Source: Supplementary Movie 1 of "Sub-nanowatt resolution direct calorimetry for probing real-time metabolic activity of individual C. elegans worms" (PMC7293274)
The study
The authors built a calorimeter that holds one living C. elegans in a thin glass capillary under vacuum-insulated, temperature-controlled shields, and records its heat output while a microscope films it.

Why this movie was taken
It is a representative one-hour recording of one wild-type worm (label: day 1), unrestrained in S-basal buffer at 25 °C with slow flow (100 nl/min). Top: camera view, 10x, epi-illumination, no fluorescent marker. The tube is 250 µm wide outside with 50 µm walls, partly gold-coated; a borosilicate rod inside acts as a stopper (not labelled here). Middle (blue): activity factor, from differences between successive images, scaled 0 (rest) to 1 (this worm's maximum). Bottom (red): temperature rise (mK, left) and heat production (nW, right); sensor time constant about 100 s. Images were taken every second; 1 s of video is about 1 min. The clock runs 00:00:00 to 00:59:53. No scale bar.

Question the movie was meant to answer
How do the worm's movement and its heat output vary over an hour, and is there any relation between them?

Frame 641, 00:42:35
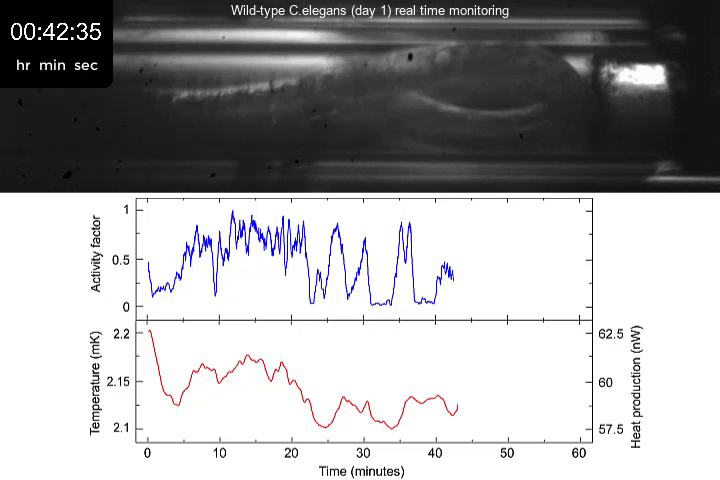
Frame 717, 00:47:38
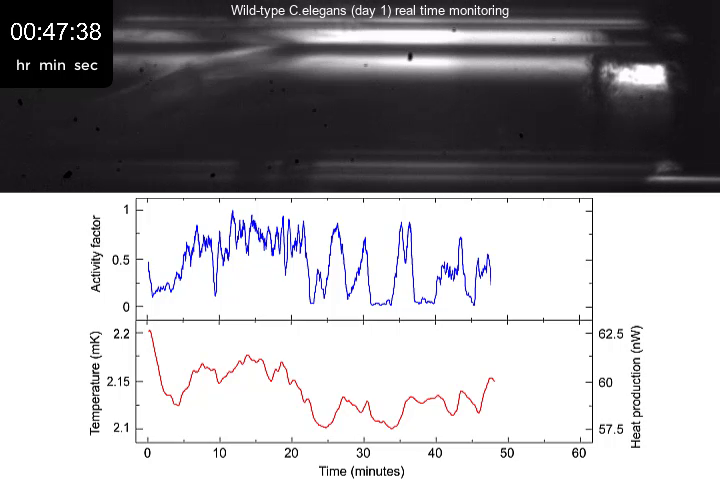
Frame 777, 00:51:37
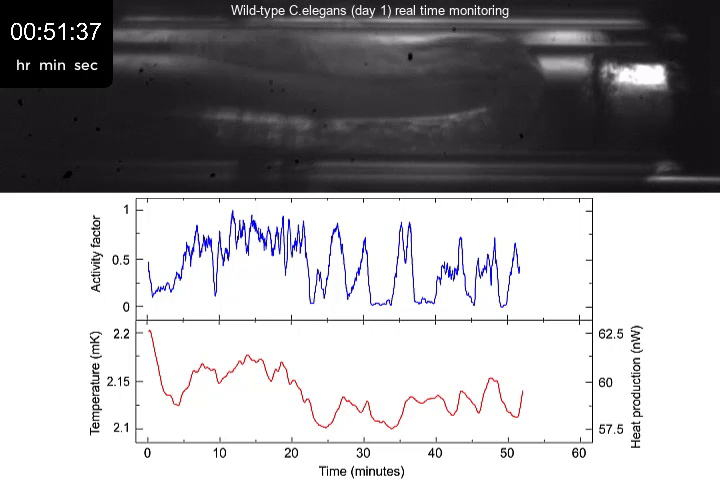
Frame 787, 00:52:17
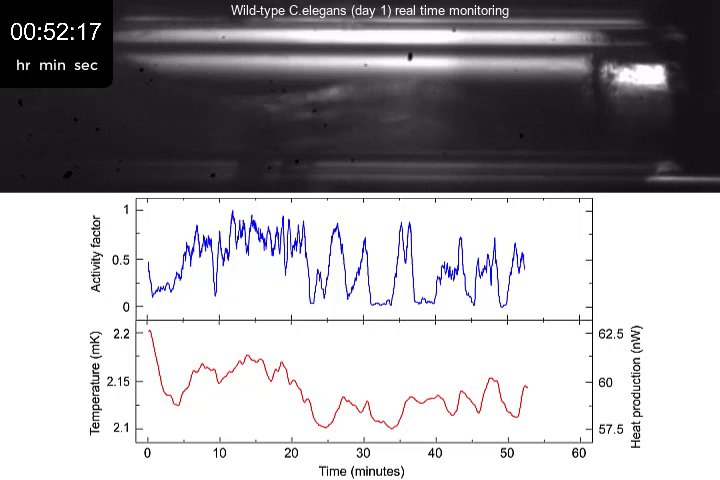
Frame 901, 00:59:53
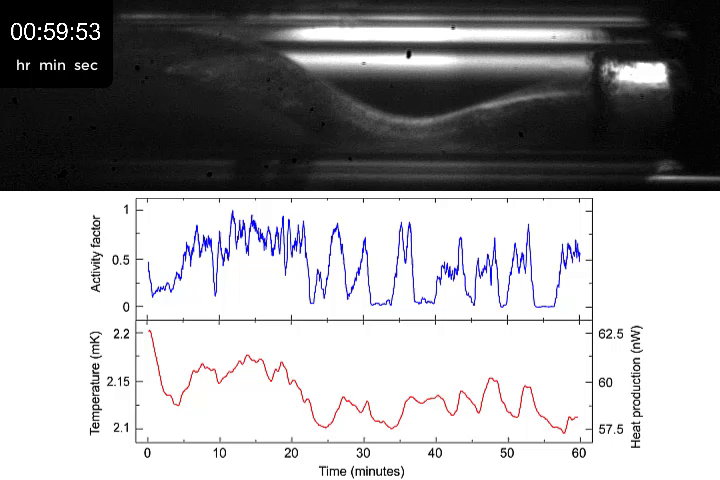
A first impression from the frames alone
Late heat peaks no longer trail movement and may precede it. Seen: around 24-37 min heat turns about one to two minutes after activity. Later the order changes. Near 43.3 min the peaks nearly coincide. Near 47.5-48 min heat reaches about 60.2 nW around or before the activity peak. Near 52.5 min heat peaks and is already falling when activity reaches about 0.85 at 53 min. That strong effort leaves no later heat peak, only a slide to about 57.4 nW. Established: a sensor with a time constant of about 100 s should make muscle heat trail movement. Inference: a metabolic rise may precede vigorous swimming (tonic co-contraction, or fuel mobilisation before a bout), or posture or position near the stopper may drive the reading. The notes describe a lagged fall here but not the lost or reversed lag.

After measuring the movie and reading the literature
Late heat still trails the worm's movement
In two of three late swimming bouts the heat maximum comes slightly before the tallest movement spike, yet in all three the heat starts to rise after the worm starts to move, so there is no good sign that heat comes first.

Tests that would settle this cannot be run here: raw heat data, more worms, muscle calcium and a calibrated moving heater are all missing. What follows is one worm in one hour.

The question is whether, late in the recording, heat stops following swimming and begins to lead it. Part of what the first reader saw is there. In two of the three bouts after 45 min, the heat maximum comes 20-28 s before the tallest movement spike. But heat is not "already falling" at 53 min: it sits on a plateau until 53.1 min and falls as the worm stops.

The order of maxima says little about which came first. Each of these bouts is several minutes of swimming with its tallest spike last, and the sensor takes about 100 s to respond. The start of a bout is a cleaner test. In three of three late bouts heat is still falling when movement begins, and turns upward 20, 53 and 39 s later. Half of the heat rise comes 64-99 s after onset late, and after onset in eight of eight bouts since 22 min. Heat artificially advanced by 90 s would have been detected.

Some measurements go the other way. Two early heat minima come 12 and 23 s before onset, and other thresholds upset single early bouts. Three late bouts are few: shifted data give all late minima after onset in 9% of trials. Sensor-corrected power near 43 min rises 15-30 s before the plotted activity step, though the worm was already moving. Cross-correlation lag is shorter late, 40 against 62-64 s, but a constant 100 s filter also shortens it, 38 against 50 s, and the difference lies within a fixed-lag null (P = 0.235). That null places heat first in 35-40% of runs per late bout.

Activity is aligned with the camera within 8 s; the heat axis cannot be checked. Partly drawn plots show red ahead of blue and can mislead.

The sensor does not explain everything. Fit drops from 81% to 64% late, and in one of five rests heat stays high. Posture, position, hidden muscle work or drift are untested causes.

The movie description already states a device lag, and Fig 3b shows heat later in five of five bouts by eye. No paper found reports heat leading movement in worms. The peak order is real in two bouts; a lost or reversed lag, or a metabolic rise before swimming, is not supported.

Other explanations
1. Metabolic rise before vigorous swimming (fuel mobilisation, co-contraction). About 0.04.
For: 2 of 3 late heat maxima precede the tallest spike; sensor-corrected power rises 15-30 s before the plotted step at 43.2 min; heat was rising before the 40.2 min bout.
Against: in 3 of 3 late bouts heat was falling when movement began. At 43 min the worm was already moving (0.31-0.37) and the camera shows no matching step. A rise within a moving bout, ahead of its strongest part, cannot be excluded.

2. Position or posture. About 0.2 as a contributor, compatible with the main explanation.
For: the thermistor lies at the end away from the stopper (Fig 1d).
Against: a crude position proxy adds nothing at 5-59 min (R2 0.64 to 0.64) and little at 41-57 min (0.64 to 0.67); occlusion adds 0.03-0.05 with opposite residual signs. Weak test, as part of the body is out of view.

3. Misregistered plots. About 0.05. Activity agrees with the camera; heat cannot be checked.

4. Drift or instrument fluctuation. About 0.2 as a contributor. Stated stability 5 uK, about 0.14 nW, over 2 h can move a flat maximum but not make a 1.5 nW bout.

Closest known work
Nearest: PMC7293274 (source, opened): same traces, general sensor lag stated; only the late peak order is unremarked.
PMC5385602 (opened, selected passages): bulk microcalorimetry, swimming costs more than crawling; averages, not timing within bouts.
PMC2834598 (opened, selected passages): worms in liquid alternate swimming and quiescence for minutes; no heat.
PMC6160429 (opened, selected passages): single-fly calorimeter with activity, time constant about 50 s; nothing on heat preceding movement in passages read.
PMC7292832 (abstract only): single-cell calorimetry.
Six searches of openly licensed papers gave no report of heat leading movement in worms. Nothing established is left as new.

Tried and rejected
- Misaligned activity clock: rejected, within 8 s.
- Reveal edges as time stamps: rejected, they disagree with the clock by over a minute early on although the final activity plot is aligned.
- Position and occlusion regressors: little gain.
- Cross-correlation at 39-46 min gives -176 s, at the edge of the search range, driven by the 37-43 min uncoupling; not a usable lag, but it does go against a constant lag.
- Sliding 13.5 min windows: 32-96 s apart from one at the search limit (-180 s); no steady decline.
- My first statement that heat rises after movement in every isolated bout was too wide: two early heat minima come 12 and 23 s before onset. Narrowed to half-rises, and to minima in the three late bouts.

